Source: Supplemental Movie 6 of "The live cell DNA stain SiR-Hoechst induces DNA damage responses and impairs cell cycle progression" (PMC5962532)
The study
The authors film cultured human cells in the far-red DNA dye SiR-Hoechst (SiR-DNA) and test whether the dye affects the cell cycle, using Cyclin B1 level and location and entry into mitosis as readouts.

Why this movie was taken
It is the dye-treated U2OS movie, paired with a DMSO control movie. Asynchronous U2OS cells express Cyclin B1-EYFP from its endogenous locus. They were given 1 µM SiR-Hoechst 2 h before imaging and kept in it, with 10 µM Verapamil to block dye efflux. Two channels were recorded: Cyclin B1-EYFP (apparently green) and SiR-Hoechst, marking DNA (apparently red); the colours are not stated. Single panel, laser scanning confocal, 20x air objective, about 8 min between frames. The experiment ran about 18 h, but the file has 62 frames, so it may be an excerpt; no clock is printed. Scale bar 50 µm.

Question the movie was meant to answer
In U2OS cells kept in the dye, how do the level and location of Cyclin B1 change over time in individual cells, and do the cells divide?

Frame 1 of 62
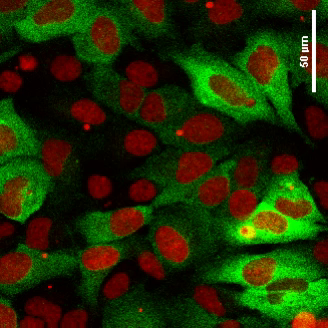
These U2OS cells each report their cell-cycle position through Cyclin B1, the activating partner of the mitotic kinase Cdk1. From other work, Cyclin B1 is scarce in G1, accumulates through S and G2, and stays mostly cytoplasmic because nuclear export outpaces import. As Cdk1 activates it moves into the nucleus, the cell rounds and condenses its chromosomes, and APC/C destroys the cyclin from metaphase. Because EYFP is on the endogenous gene, its signal should follow natural synthesis and destruction. SiR-Hoechst binds the DNA minor groove, so it could itself cause damage. In p53-proficient cells such as U2OS, a G2 damage response can send Cyclin B1 into the nucleus and then eliminate it without division, so location and fate both matter.

The population is now unsynchronised. Many cells have almost no Cyclin B1 around their nuclei, probably G1 or early S; others have intermediate levels, and about ten are rich in it, probably G2. In these the cyclin fills the cytoplasm and the nuclei are comparatively depleted, so nuclear entry has not clearly begun. Nuclei are smooth and interphase, with no clear mitotic figure. Small DNA bodies beside some nuclei may be micronuclei or apoptotic debris. The cells have already had two hours in dye, so this is not an untreated baseline.

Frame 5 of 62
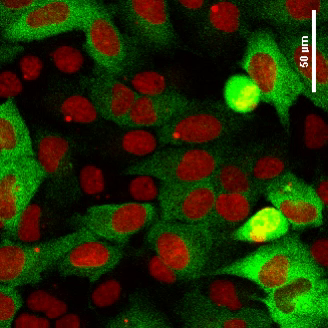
Two of the cyclin-rich cells have entered mitosis in the dye, and their sequence argues against a G2 damage exit. In the upper of the two, Cyclin B1 stays mostly cytoplasmic while the nucleus rounds up, then floods the nucleus within about one 8-minute interval. By the next, the cell has become a sphere, with its DNA condensed into an irregular mass, probably prometaphase. The lower cell fills its nucleus at about the same time and is still pulling in its edges, so it is probably in late prophase or early prometaphase.

Such abrupt entry probably reflects the known Cdk1 feedback, in which active Cyclin B1–Cdk1 promotes its own import. Damage-induced nuclear retention would not be expected to bring rounding and condensation. The small DNA body beside the upper nucleus stays cyclin-poor as the nucleus fills, suggesting a micronucleus with poor import.

The other cyclin-rich cells keep Cyclin B1 cytoplasmic, as expected in G2. Neither mitotic cell has yet degraded its cyclin or divided.

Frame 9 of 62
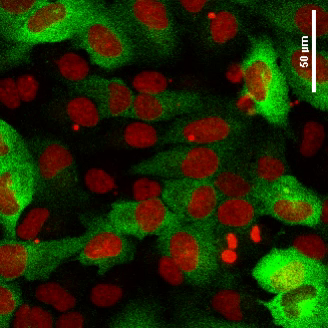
Both mitotic cells have satisfied the spindle checkpoint, destroyed their Cyclin B1 and separated their chromosomes, so 1 µM dye has not blocked mitosis in them. Each formed a metaphase plate while still full of cyclin, then lost nearly all that remained within about one 8-minute interval. The signal in these round cells is clipped at its brightest, so an earlier partial fall could be hidden. Neighbours kept theirs and the DNA stayed in focus, so this is probably APC/C-driven proteolysis. In the lower cell only a faint trace of cyclin was left when the plate had become a broad, notched mass, probably just starting anaphase, as expected if most destruction precedes visible separation; separase, also freed by APC/C, probably then let the sister chromatids part. The upper cell is further along, its two DNA sets now swelling into rounder, dimmer daughter nuclei.

The round DNA body beside the lower cell never joined the plate and now lies by one daughter set, so it is probably a micronucleus or adhering debris.

Below it, another cyclin-rich cell has retracted its tail and its nucleus is gaining cyclin, probably entering prophase.

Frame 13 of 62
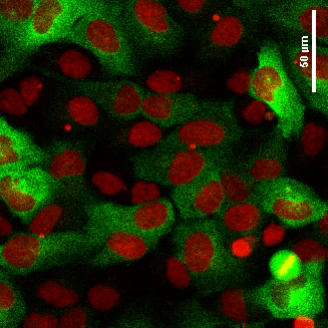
The third cyclin-rich cell has gone from late prophase to a tight metaphase plate in about half an hour, so chromosome condensation, capture and alignment still work in 1 µM dye. Its nucleus filled with Cyclin B1 as it rounded, then its chromosomes gathered from an irregular mass into a narrowing bar. The cyclin remains high throughout the sphere, including around the plate, as expected while the spindle checkpoint restrains APC/C. Anaphase has not begun.

The touching G2 neighbour still keeps cyclin out of its nucleus, suggesting that each cell makes the commitment on its own.

Among the divided cells, the upper pair's nuclei have become larger and smoother and remain cyclin-poor, consistent with early G1, when APC/C-Cdh1 is known to keep destroying the cyclin. In the lower pair, one daughter nucleus is decondensing. The other is partly obscured by the round body, whose persistent compactness now favours condensed debris over a micronucleus.

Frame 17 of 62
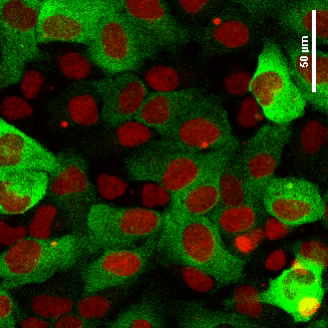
The third cell has completed the same exit as the first two: within one 8-minute interval it lost nearly all of its Cyclin B1 and split its plate into two parallel chromosome sets. The fall is confined to this cell, again fitting APC/C-driven proteolysis once the checkpoint is satisfied. Over the next three intervals the outer set swells into a rounder, dimmer nucleus, as expected when falling Cdk1 activity lets chromosomes decondense. Its sister overlaps the G2 neighbour, so the cyclin signal there is probably the neighbour's.

That neighbour looks richer in cyclin and has drawn in its margins, which would thicken it, yet its curved nucleus stays depleted. The bright cell at upper right has likewise shortened its tail without nuclear entry. Both are probably late G2, not yet committed. The compact, DNA-bright body over the neighbour's far edge may be debris.

Nearly all interphase cells brightened together by about a quarter, mostly in one interval, so this is probably a field-wide imaging shift; the intermediate cells give no clear evidence of new synthesis here.

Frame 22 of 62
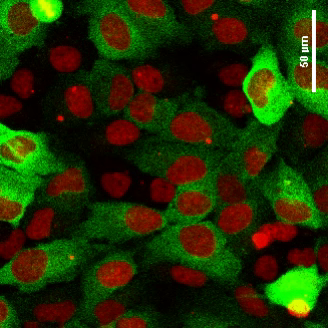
Two more cells have committed to mitosis in the dye. In the G2 cell at upper left, Cyclin B1 began entering the nucleus, and one interval later the cell was a sphere with condensing DNA. Its chromosomes passed through an irregular mass, then formed a plate that has persisted for about 8 minutes with cyclin still high, so APC/C is probably still restrained.

The neighbour of the third divided cell kept its nucleus depleted until the last interval, then flooded it with cyclin while becoming more compact. The switch is again abrupt, and the faintly stained nucleus shows no clear condensation yet, so import came before visible chromosome condensation in this cell. As this neighbour drew away, the overlapped daughter nucleus emerged cyclin-poor and somewhat lobed, supporting the view that the cyclin there was the neighbour's.

The bright upper-right cell still excludes cyclin from its nucleus, although it looked richer than the upper-left cell did before entry. Cyclin abundance alone therefore probably does not set the timing; Cdk1 activation by Cdc25 against Wee1 and Myt1 is a likely additional control, although cell thickness also affects brightness.

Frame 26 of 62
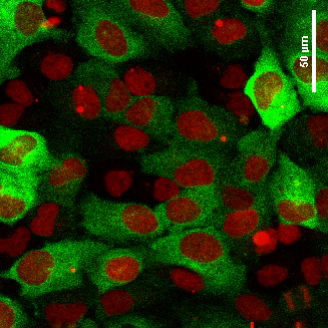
Both committed cells have now left mitosis, bringing the divisions seen in dye to five. The upper-left cell lost nearly all its Cyclin B1 and began separating its plate in one 8-minute interval, and its two chromosome sets then moved apart. One now lies against the G2 neighbour, which has kept its own cyclin, again fitting APC/C activation confined to the dividing cell.

The lower-right cell rounded up after its nuclear flood, held a plate with cyclin high, then lost the cyclin and separated two parallel chromosome sets within the last interval. Nuclear entry to anaphase took about half an hour, so its spindle checkpoint was probably satisfied without prolonged delay. The sets are faint, so a small lagging fragment cannot be excluded.

The bright upper-right cell still holds most of its cyclin in the cytoplasm. The two cells at the left edge also remain cyclin-rich without clear nuclear entry, and neither has gained more than its neighbours, so both are probably waiting in G2.

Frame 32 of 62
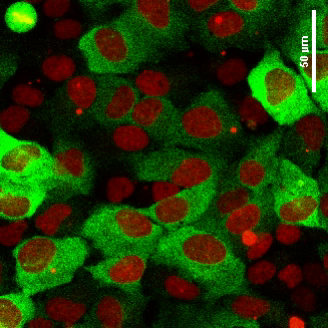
A sixth cell, the G2 neighbour at the upper-left corner, has now committed to mitosis in the dye. Its nucleus filled with Cyclin B1 before the cell rounded up. Within one further 8-minute interval it was a sphere, and its chromosomes then gathered into a plate. The cyclin is still high, so APC/C is probably still held back by the checkpoint. This cell waited while its neighbour destroyed its cyclin, again fitting cell-by-cell control.

The two latest divided cells have gone on to form rounder, dimmer, cyclin-poor daughter nuclei, consistent with decondensation and early G1.

Several intermediate cells in the lower centre look richer in cytoplasmic cyclin, but most cells brightened together by about a fifth, largely in one interval, so only part of this is likely to be G2 synthesis. In the lower-left one, a small cyclin focus persists over the nucleus or at its edge, possibly a centrosome, where Cyclin B1 is known to gather in late G2. A separate DNA-stained body lies farther out in its cytoplasm.

The upper-right cell has stayed cyclin-rich without nuclear entry since the first frame, about four hours; a long G2 or a delay are both possible, and blaming the dye would require the DMSO control.

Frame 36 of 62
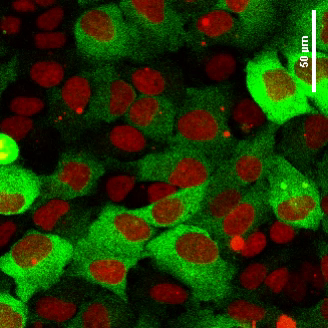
The sixth cell has divided in the dye and a seventh has entered mitosis. In the upper-left cell, Cyclin B1 fell to near background and two parallel chromosome sets appeared within one 8-minute interval, again fitting checkpoint release followed by APC/C-driven destruction. The sets moved apart, then became rounder and dimmer, consistent with decondensation into G1 nuclei.

At the left edge, the upper cyclin-rich cell gained some nuclear cyclin before flooding its nucleus in a single interval. One interval later it had withdrawn its long process and rounded up with condensed DNA. Its lower neighbour still excludes cyclin, so the switch remains cell-specific.

The upper-right cell has spent another half hour cyclin-rich without nuclear entry, leaving a long G2 or a delay possible. In the cell below it, a second cytoplasmic focus has brightened beside one seen since the start. Both also take up the DNA dye, so they are probably micronuclei, debris or dye-holding vesicles rather than centrosomes. In the lower-left cell, the DNA-stained body has moved from the cytoplasm to the nuclear edge and over it. It is distinct from the cyclin focus seen earlier, which has faded from view, so that focus may still have been a centrosome.

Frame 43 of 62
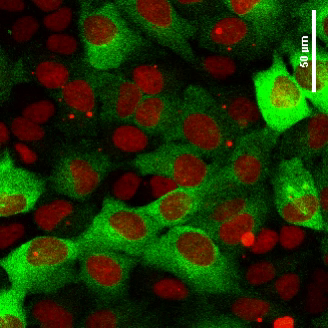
The seventh cell has completed mitosis in the dye. It held a metaphase plate with Cyclin B1 high, then lost nearly all its cyclin and split its chromosomes within one 8-minute interval, again fitting checkpoint release. The daughter nucleus fully in view is now thicker and dimmer, consistent with decondensation. The cyclin-rich lower neighbour has spread toward the vacated space without nuclear entry.

The upper-right cell is finally gaining nuclear cyclin, but over several intervals rather than in one abrupt flood. It has drawn in its margins yet remains angular, with uncondensed DNA. This could be slow prophase entry or damage-linked nuclear retention; rounding or cyclin loss without division would separate them.

The lower-centre G2 cells look slightly dimmer in the last interval, but almost every cell dims with them, so this is probably a field-wide imaging dip and not early cyclin loss. In the right-hand cell, both round foci persist, and a separate strand of cyclin now crosses the nucleus. The DNA beneath it is unbroken, so the strand is probably cytoplasm in a groove of the nuclear surface.

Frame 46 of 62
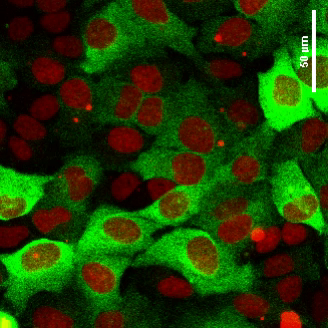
An eighth cell, at the lower-left corner, has entered mitosis in the dye. Its nucleus was still depleted at the start, gained Cyclin B1 over one interval, and by the next the cell had pulled in and rounded with cyclin throughout. Intense DNA signal now overlaps high cyclin, suggesting condensed chromosomes in prometaphase with APC/C still restrained, though the edge of the field hides most of the cell.

The upper-right cell has not followed. Over the same 24 minutes its nucleus stopped gaining cyclin and, if anything, is again slightly poorer than before, with smooth, uncondensed DNA. That weakens the prophase reading. Import and export may still be balanced in a prolonged G2, although a focus shift could alter nuclear signal; its cyclin has not been lost.

The lower-left G2 cells look brighter, but nearly all cells rose together by about 30%, mostly in a single interval. This is probably a field-wide imaging shift, so the movie shows no separate gain of cyclin in this group over these intervals; their nuclei remain depleted.

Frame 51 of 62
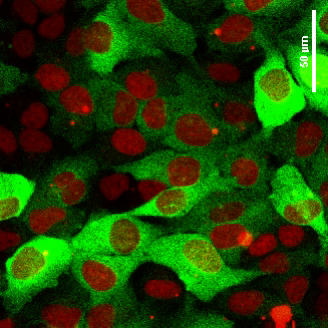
A ninth cell, at the right edge beside the stalled upper-right cell, has probably committed to mitosis in the dye: its nucleus was still cyclin-depleted two intervals ago, gained Cyclin B1 in the next and was flooded by the last. It has not yet visibly rounded, so this could still be damage-linked entry, though the abruptness matches the earlier mitoses. In the lower-centre G2 cell the nucleus has also begun to gain cyclin, perhaps the first sign of entry.

The lower-left corner cell lost its cyclin within one interval, leaving compact, cyclin-poor DNA that has since become rounder and dimmer. This fits APC/C release after a short mitosis, but the field edge hides whether the chromosomes separated.

The upper-right cell still keeps cyclin mainly cytoplasmic around smooth DNA, even as its neighbour switched. It has lost no obvious cyclin, favouring prolonged G2 over damage-induced elimination.

The left-edge and lower-left G2 cells have become brighter and more compact without nuclear flooding; synthesis and cell thickening may both contribute. The lower-left cell's DNA-stained body has shifted from over the nucleus to beside it, so it lies outside the main nucleus, as a micronucleus or debris would.

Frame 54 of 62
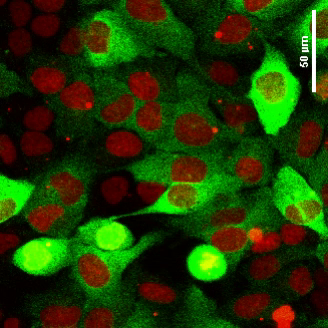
Three more lower G2 cells have switched into mitosis in the dye, bringing entries to twelve. The lower-centre cell flooded its nucleus with Cyclin B1 while still spread, then condensed its chromatin and retracted, and is now a sphere with an irregular chromosome mass, probably prometaphase. Nuclear import therefore preceded rounding. Its two neighbours to the left gained nuclear cyclin one interval later and then flooded, drawing in their margins, so they are probably in prophase. This argues against early cyclin destruction in this lower-centre group. The G2 cell between them still keeps its nucleus depleted, so near-synchrony probably reflects similar cycle age.

The right-edge cell rounded, formed a plate and then lost its cyclin, about 24 minutes after nuclear flooding. That confirms mitosis rather than damage-linked entry, though the field edge hides chromosome separation.

The upper-right cell still holds its cyclin mainly in the cytoplasm. In the cell below it, the cyclin strand still crosses a nucleus whose DNA remains one continuous body, again fitting cytoplasm in a surface groove.

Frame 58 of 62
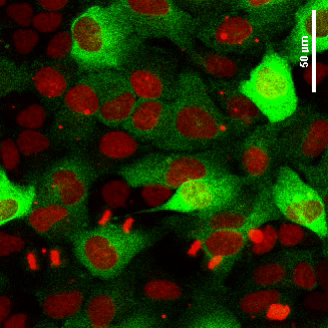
The three lower cells have all divided in the dye, and two of them show cyclin destruction starting well before the sisters part. In the lower-centre cell, Cyclin B1 fell over about three intervals, mostly with the plate intact. The upper cell of the left pair had lost part of its cyclin one interval before anaphase. This fits APC/C acting from metaphase, when other human cells begin to lose the cyclin (PMC11445581), with sister separation following once separase is freed. The left cell kept its cyclin high until the final interval, so each cell's checkpoint probably released separately. The left pair took about half an hour from nuclear flooding to anaphase; the lower-centre cell took nearer 48 minutes. At the right edge, one compact chromosome set has swollen into a cyclin-poor nucleus, so that cell has also left mitosis.

The left cell's DNA-stained body now lies between its two chromosome sets, outside both. A similar body was in the cytoplasm before mitosis, so it is more likely a micronucleus or debris than a newly lagging fragment.

The tailed cell in the centre is gaining nuclear cyclin, possibly beginning prophase. The upper-right cell's nucleus has also gained some, but without rounding or condensation, so its delay remains unresolved.

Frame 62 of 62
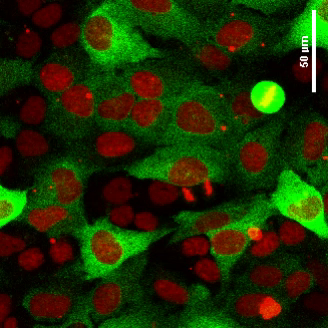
The long-delayed upper-right cell has finally committed to mitosis, as has the tailed central cell, bringing entries seen in the dye to fourteen. Both finished filling their nuclei with Cyclin B1 in the same 8-minute interval, then rounded and condensed their DNA. The upper-right cell's chromosomes passed from a ring, typical of prometaphase, to a plate. It had been cyclin-rich since the first frame, nearly eight hours, and for the last five its cytoplasmic signal was close to its ceiling. That was therefore a prolonged G2, and its slow nuclear gain was not a terminal damage exit. Its cyclin is still high, so APC/C is probably restrained and its division remains unseen.

The central cell kept its cyclin on a plate, then lost nearly all of it as its chromosomes separated, about 24 minutes after flooding. The earlier lower daughters have decondensed into cyclin-poor nuclei; the left cell's DNA body stays outside them.

Cells thus accumulate, import and destroy Cyclin B1 and divide in 1 µM dye, with no clear elimination without division. Whether G2 is lengthened needs the DMSO movie.

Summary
Cyclin B1 charges each U2OS cell for mitosis: it accumulates in the cytoplasm through G2, enters the nucleus as Cdk1 is activated, and is probably destroyed by APC/C once the spindle checkpoint is satisfied. This movie shows the cyclin's level and location; Cdk1, APC/C and checkpoint activity are inferred.

Over about 8 h (62 frames at 8 min), fourteen cells entered mitosis. Two had entered by about 30 min and had separated their chromosomes by 1 h; others followed individually, with a cluster of three near 7 h. Most filled their nuclei within one or two intervals, rounded up, formed a plate with cyclin high, then lost it around anaphase, often about half an hour after flooding and once nearer 48 min. Chromosome separation was seen in eleven. Two more lost cyclin at the field edge, where separation was hidden but a cyclin-poor nucleus re-formed, and one was still on its plate at the end. Many daughters re-formed cyclin-poor nuclei. Several interphase cells ended brighter in cyclin, but the whole field also brightened and dimmed in steps, so short rises in single cells are not reliable evidence of synthesis.

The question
In individual dye-treated cells, Cyclin B1 is high in the cytoplasm before mitosis, floods the nucleus at mitotic entry and disappears at exit, and cells do divide. The movie answers this clearly for the mitotic cells: frames 5–9, 13–17, 22–26, 32–36 and 54–62 show the sequence. I saw no clear cyclin elimination without division.

It answers only partly for the population. Some cyclin-rich cells, including one at the left edge and one at the right, remained undivided throughout, and the upper-right cell entered only near the end. The paired DMSO movie shows the same order of nuclear filling, rounding and cyclin loss, in about twenty cells. It has no DNA channel and its cells are not matched in number or cycle stage, so these two films alone cannot show whether the dye slows G2 or lowers mitotic frequency. Later fates lie beyond this file.

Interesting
1. *Cyclin abundance does not predict entry time.* The upper-right cell was cyclin-rich from the first frame and stayed undivided for nearly eight hours, gaining nuclear cyclin slowly and then pausing, while other cells overtook it. This could be normal variation or a reversible G2 checkpoint. The delay is clear, its cause unknown. Test: compare G2 durations with DMSO, using a Cdk1 activity sensor and a live damage marker such as 53BP1.

2. *Cyclin loss varies in pace.* The lower-centre cell lost cyclin over about three intervals, mostly before anaphase; others appeared to lose it within one. Round DMSO cells also sometimes show an intermediate level before loss, so a graded fall is not peculiar to the dye. Kinetochore attachment may finish at different rates, but 8-minute sampling and a signal clipped at its brightest, which hides early loss, limit my confidence to moderate. Test: image every minute at lower gain with labelled kinetochores and a checkpoint protein such as Mad2.

3. *Some DNA bodies stay outside nuclei through division.* The lower-left cell's body was already in the cytoplasm hours before mitosis, and a similar body lay between its separating chromosomes and was not incorporated. It may be a micronucleus or debris; I am unsure which. Test: lamin and centromere labelling, with z-stacks and DMSO counts.

